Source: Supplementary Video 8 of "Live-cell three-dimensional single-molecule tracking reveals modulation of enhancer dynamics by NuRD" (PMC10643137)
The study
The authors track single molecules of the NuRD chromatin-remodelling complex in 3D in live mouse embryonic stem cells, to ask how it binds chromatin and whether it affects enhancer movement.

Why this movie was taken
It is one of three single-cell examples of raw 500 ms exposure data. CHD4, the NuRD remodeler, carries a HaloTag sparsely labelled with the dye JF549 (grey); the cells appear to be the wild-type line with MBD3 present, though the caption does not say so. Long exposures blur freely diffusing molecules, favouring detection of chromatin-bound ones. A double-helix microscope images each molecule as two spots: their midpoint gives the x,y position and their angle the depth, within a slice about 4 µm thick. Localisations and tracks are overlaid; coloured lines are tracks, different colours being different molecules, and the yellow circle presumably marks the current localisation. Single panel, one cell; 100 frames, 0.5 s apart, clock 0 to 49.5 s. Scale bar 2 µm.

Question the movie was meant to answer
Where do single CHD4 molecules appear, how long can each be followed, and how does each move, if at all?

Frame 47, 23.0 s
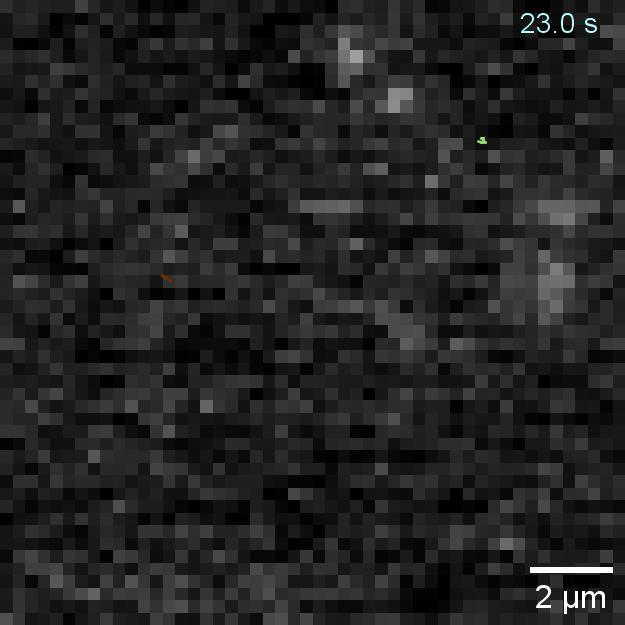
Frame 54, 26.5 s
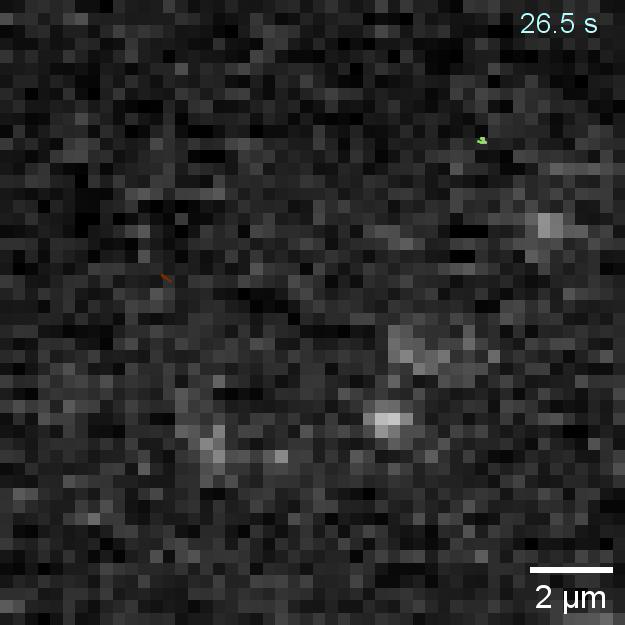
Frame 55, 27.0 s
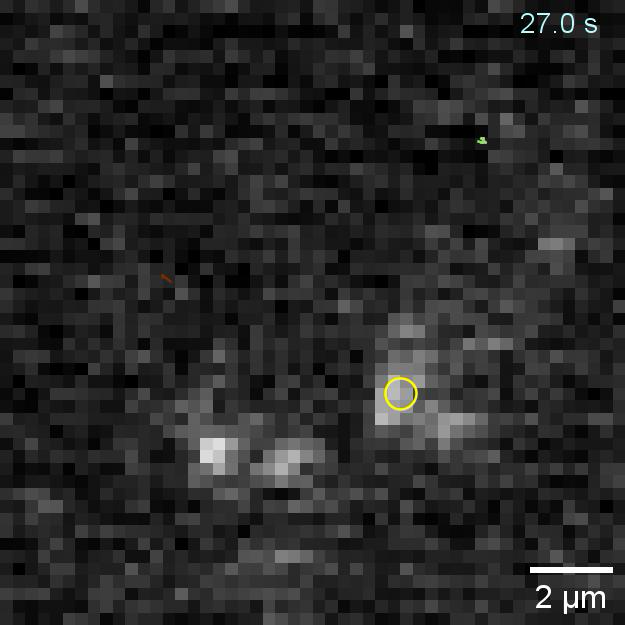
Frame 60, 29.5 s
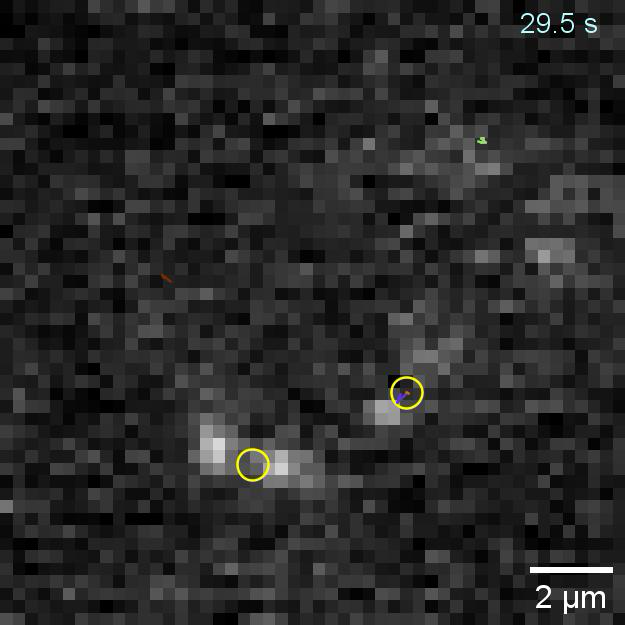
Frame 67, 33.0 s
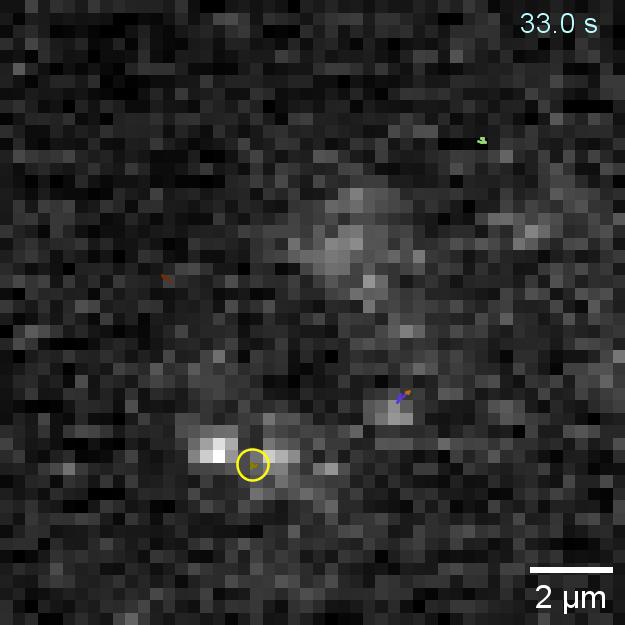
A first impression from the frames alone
CHD4 light returns to the same 3D position after about 14 s of darkness. Seen: two lobes about 1.4 µm apart hold one place and angle from 22.5 to 25.5 s, vanish, then recur from 40.0 s with a midpoint within about 0.1 µm of the first and nearly the same angle, so at a similar depth. The tracker circles neither episode. Inference: a dye that went dark and recovered on one CHD4 bound for over 25 s is simplest. Repeated binding at one locus would be more interesting, because it would mean NuRD revisits a site within seconds. Either reading needs a site that barely moved over about 20 s, so a blinking fixed emitter must also be excluded. If it is one fixed site, it also argues against lateral or focal drift between the two episodes.

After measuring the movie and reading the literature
Single-molecule spot goes dark, returns in place
Once, in one stem-cell nucleus, a single-molecule spot attributed to the remodeller CHD4 went dark for about 13.5 seconds and came back within roughly 0.1 micrometre at a similar depth; a dye that switched off and on is the likeliest cause, but that was not tested.

The tests that would name the cause could not be run: there is no JF549 dark-time control in cells, no second colour and no unlabelled cell. What follows is one event in one cell.

CHD4, the motor of NuRD, was followed as single molecules in a live mouse embryonic stem cell. Each appears as two lobes; the midpoint gives position and the angle depth. An uncircled pair lights up, goes dark and returns.

The pixels agree. A template fitted to every frame is at background before frame 46, bright in both lobes in 46-52, at background in 54-79 and bright from 81 to the end: a gap of about 13.5 s. Averaged fits place the second midpoint 21-25 nm from the first, 95% upper bound about 0.12 um, with angle and brightness within error. Single-frame fits are less tight, differing by 75-90 nm in x at just over 2 SE. The clip is a continuous stretch of Video 2.

Video 2, seen one frame in seven, shows the site lit to about frame 105-112, at double amplitude at 105, faint at 147 with another angle, then mostly dark for half an hour. A permanent speck is unlikely, but more than one emitter may share the place.

The likeliest cause is a reversible dark state of one dye on one CHD4 that stayed bound, about 55%. This is inference: NuRD is reported to stay bound for a minute or more, and related dyes show dark gaps. A second CHD4 at or near the site, or rebinding, takes about 27%.

Counts speak against a general claim. Neither of the two other full-rate clips has a clean case. Among 756 bursts in Video 2 no fully dark 10-35 s gap was found, although that test also misses this event. Returns exceed shifted positions at 35-140 s (9 against 1.9), but also at 280-560 s (10 against 3.6) and later (12 against 6.2), which one bleaching dye would not give and clustering or fixed emitters could. The control was not matched for the dark gap.

The text and figures I read do not report returns. Linking joins subsequent frames with no gap closing described, so this event would count as two molecules. Extended Data Fig. 4e shows pairs reappearing after a gap in an MBD3 strip, without comment. I did not open the images of main Figs 1-3. The nearest opened paper, PMC7536177, already describes such dark gaps for related dyes. This is a likely dye effect, and no evidence that NuRD revisits a site.

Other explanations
1. A second labelled CHD4, or the same one after release, at the same locus or close by; about 0.27. FOR: 9 same-place, same-angle returns with dark samples after 35-140 s (from 8 bursts) against 1.9 expected from shifted positions; excess persists at longer lags; emitters cluster; doubled amplitude at frame 105; position bound of about 0.12 um leaves room for a neighbour. AGAINST: sparse labelling, matched brightness, slow reported dissociation. The excess may also come from blinking or fixed emitters (173,295 in Video 2 returns repeatedly).
2. Fixed emitter that is not CHD4 (autofluorescent speck, stuck dye); about 0.10. FOR: still, never circled, isolated later signals at the site. AGAINST: dark for nearly all of 2,000 s; brightness like single dyes. No unlabelled-cell movie.
3. Same molecule leaving the focal slice and returning; about 0.05. AGAINST: angle steady within each episode, and it must return to the same place.
4. Noise, drift, splice, duplicated frames or pure chance; about 0.03. AGAINST: amplitude about 5-9 background SD in most lit frames, continuous parent video, a steady second site moving about 0.1 px between the first and last thirds of frames 1-59.

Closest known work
Nearest opened: PMC7536177 (opened), repeated emission separated by dark gaps at one place for PA-JF549, PS-CFP2, mEOS3.2 and CAGE635; same behaviour, but a photoactivatable relative of the dye, surface-bound, higher power; long off-time tail is described for PS-CFP2. PMC11301680 (opened): HaloTag-TMR in live E. coli switches between bright and dark; JF549 is a TMR relative (established knowledge). PMC4381973 (opened): Sox2 in mouse ES cells; asks whether blinking distorts maps of stable binding and models local rebinding. PMC10643137 (source, opened): long NuRD residence, no returns described in what I read. PMC7873255 (PRC1 tracking): seen in search, not opened. Left as new: only that one CHD4-JF549 spot in this dataset shows a 13.5 s gap and return, and that the linking rule as described would count it as two molecules. No paper on CHD4 or NuRD returning to one site turned up in a small search.

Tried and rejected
Splice, duplication and drift: rejected. Permanently blinking speck: made unlikely, not excluded, by the 2,000 s trace. Exceptional immobility: dropped; the slow-state constant would predict about 335 nm at 13.5 s, but it sits near the coverslip noise floor and another emitter is as still. Population recurrence in Video 2: weak evidence only. Read at 1 frame in 7 and needing bursts of two samples, it misses the event studied here, so its zero at 10-35 s does not show absence; the shifted-position expectation carried no dark-gap requirement, so it is not a matched control. The looser count of a check (23 returns at 21-280 s) is not used because repeated sites are counted several times. A relaxed version that includes this event was not run.

